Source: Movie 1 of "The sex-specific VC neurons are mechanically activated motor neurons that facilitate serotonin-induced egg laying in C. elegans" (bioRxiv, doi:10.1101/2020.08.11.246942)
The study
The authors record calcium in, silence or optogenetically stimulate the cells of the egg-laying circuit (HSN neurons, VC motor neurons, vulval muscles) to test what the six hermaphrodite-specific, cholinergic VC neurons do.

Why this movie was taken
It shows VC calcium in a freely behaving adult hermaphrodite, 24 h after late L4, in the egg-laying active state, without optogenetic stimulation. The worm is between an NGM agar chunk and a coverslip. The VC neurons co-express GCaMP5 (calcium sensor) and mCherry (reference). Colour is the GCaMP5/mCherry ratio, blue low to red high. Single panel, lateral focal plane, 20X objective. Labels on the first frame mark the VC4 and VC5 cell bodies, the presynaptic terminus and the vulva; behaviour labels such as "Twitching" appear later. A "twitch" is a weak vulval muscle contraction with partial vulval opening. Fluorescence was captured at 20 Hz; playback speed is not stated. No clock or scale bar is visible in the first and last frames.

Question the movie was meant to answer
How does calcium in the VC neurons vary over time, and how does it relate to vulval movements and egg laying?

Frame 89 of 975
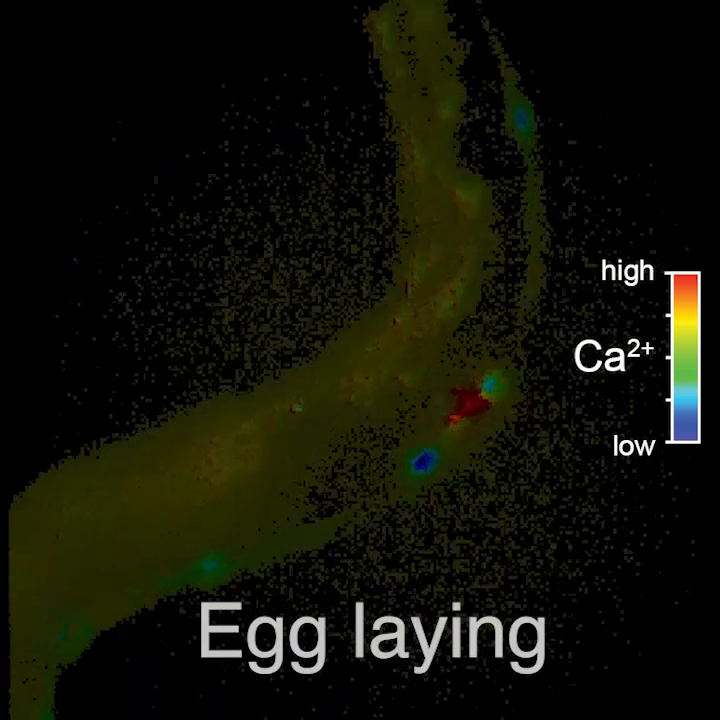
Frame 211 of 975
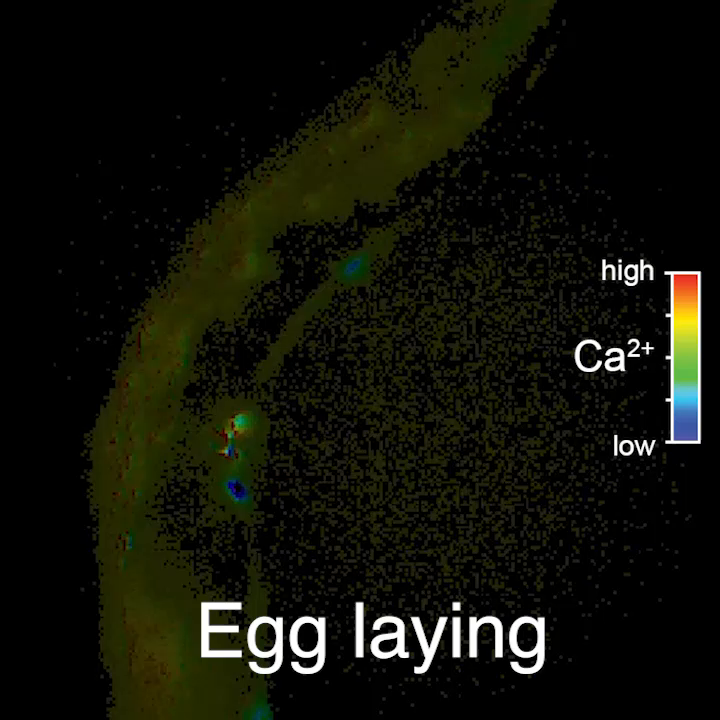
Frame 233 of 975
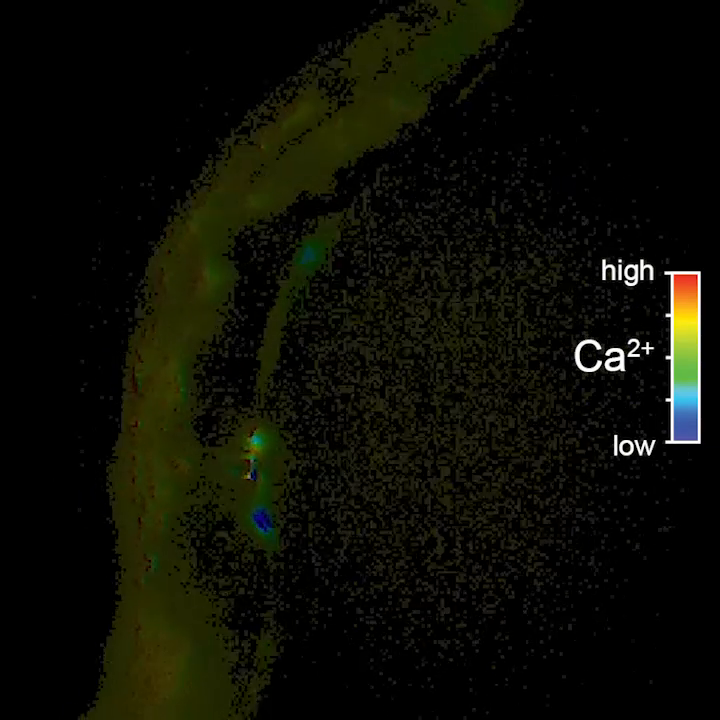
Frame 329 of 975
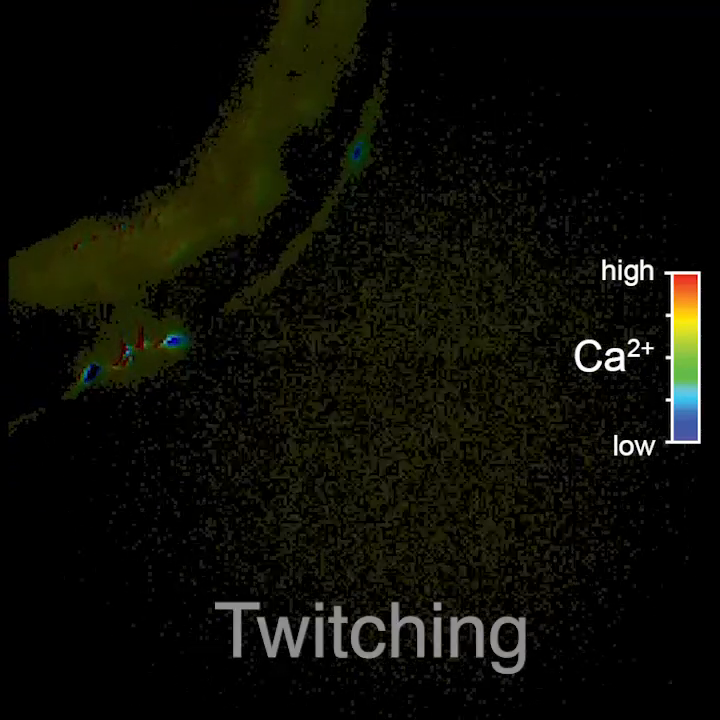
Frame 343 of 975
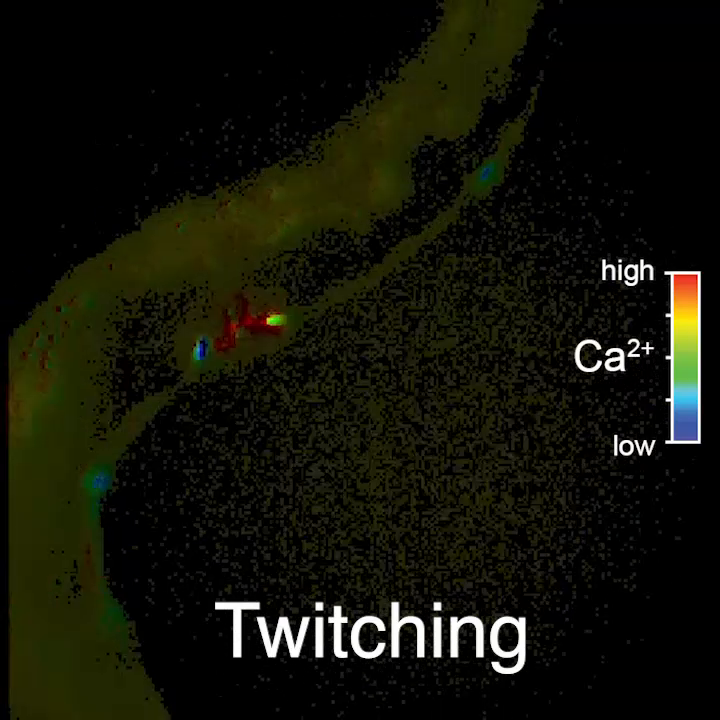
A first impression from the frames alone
Somatic recruitment shifts from VC5 alone to mainly VC4 over five successive vulval events. Seen: in the first egg laying and first twitch, VC5's soma rises strongly while VC4's stays low. In the second egg laying VC4 rises evenly to middle values (about frame 529) and is still above its earlier level when back in focus (613-641). In the second twitch both appear raised. In the third (919-975), VC4's soma reaches upper values while VC5's rises to about the middle at most. The first rise starts on the VC5 side of the terminus, but the last starts on the VC4 side. Inference: the two neurons may be driven independently, and their excitability, input or feedback may change within a bout. Caveats: this is one animal with five events, opposed-edge misalignment blurs the later VC4 readings, and the worm turns before the last event.

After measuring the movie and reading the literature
Front vulval neuron joins late in egg-laying bout
In one worm, the nerve cell just behind the vulva showed high calcium and its partner in front showed little during the first two of five vulval events, and the front cell was raised in the last three; the cause is untested.

Limits first. This is one worm and five events, read from display colours. Registered raw channels, the test the claim most needs, were not available. The last event does not clearly start on the VC4 side, and VC4 exceeds VC5 at the soma in 1 of 5 events.

What is seen. VC4 and VC5 flank the vulva and share a terminus. Tracked somas read on the full colour bar give VC4 0.19, 0.11, 0.40, 0.63, 0.72 and VC5 0.92, 0.75, 0.98, 0.80, 0.35. VC4 is low in the first two events and raised in the last three. The VC4-half share of early terminal red is 0.10, 0.34, 0.59, 0.90, then 0.59. The rise over events 1-4 holds in 9 of 9 settings; event 5 breaks it in 9 of 9, falling to 0.40 after subtraction. The clearest VC4-first start is event 4, before the turn.

Artefacts. Both somas read higher on the image-left edge in 93-94% of frames, a fixed channel offset. VC4 is nevertheless higher late than early in 11 of 11 position-matched comparisons, and events 2 and 4 start at nearby places with opposite order. Against this, VC4 reads 0.32 near the left edge at event 2 onset, and its later between-event level equals VC6's, so edge and blur effects may supply part of the rise, especially event 3.

Second movie. In Movie 5, another worm under muscle stimulation, the soma labelled VC5 stays at 0.43-0.49 at the frames read from 165 to 541, is at 1.00 by 577 and falls later, while the terminus stays off-scale by eye. That repeats unequal recruitment in 1 of 1 movie, not the shift. Fig. 7E appears to label the cells the other way round.

Paper. Fig. 2B shows VC5 above VC4 in what look like stills of this animal, without comment. Fig. 2C gives one trace, Fig. 8 one VC node. I found no comparison of the cells in the text or in Collins 2016, PMC5142809.

Untested. The cause: local contraction or stretch, posture, excitability, or chance. Timing against soma approach is mixed: at the 25% marks calcium leads in events 1 and 4, weakly in 3 and 5, and lags in event 2. Many bouts with registered VC4 and VC5 traces, and with anterior and posterior muscles scored, would decide.

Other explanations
1. Channel misregistration: real, constant in sign, inflates VC4's yellow edge. It does not reverse the E1-E4 order (shift of +/-8 px leaves it) and does not explain the rise of the 15th percentile at matched x. True registration not run. About 10% as main cause.
2. Blur or background mixing (gut about 0.65): plausibly explains VC4's 0.40 in E3 and the 0.35-0.38 levels between events, which match VC6. Does not easily explain 0.63-0.72 in E4-E5. Focus was not measured. About 15%.
3. Posture: bend across VC4-VC5-VC6 at onset is alike in E1-E4 (-32, -21, -26, -33 degrees), against that simple rule; bending on the VC4 side was not measured, and E5 follows a turn (axis -47 degrees).
4. Event type: one egg (E1) and one twitch (E2) are low for VC4; one egg (E3) and two twitches are raised. Type alone does not set it, 5 events.
5. Chance: E5's terminal share (0.59, or 0.40 subtracted) argues against a steady progression; open.
6. Swapped identity: unlikely, VC5 stays in view through the gap with the VC6-side cord beyond it.

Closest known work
Nearest opened: PMC5142809 (Collins 2016, checks, passages). Same: VC transients in bursts in the active state, variable in amplitude, strong in VC4 and VC5 somas, phased with body bends. It also reports uncoordinated anterior and posterior vulval MUSCLE contraction without HSNs. Differs: no VC4 against VC5 comparison found. Source preprint 10.1101/2020.08.11.246942 (opened): muscle contraction activates VCs, cells pooled. PMC6363226 (not opened, search abstract only): HSN serotonin and NLP-3. Left as new: unequal VC4/VC5 recruitment that changes between events of one bout, in one worm. Later papers on muscle-to-VC feedback, known from memory, were not found by search, so they are not excluded as prior reports.

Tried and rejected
First locator locked onto the colour bar. First colour scale clipped at yellow, redone. Raw-channel registration and focus measurement: not possible or not run on the rendered ratio. VC6 track failed after about frame 920. "Last event starts on the VC4 side": rejected as not robust. "Calcium always precedes soma approach": rejected, E2 is opposite. Movie 5 used hand-placed points; VC4-labelled readings failed in many frames and are saturated elsewhere, so only the VC5-labelled soma gives a usable time course. Duplicate frames occur only in the still title section, to frame 61.

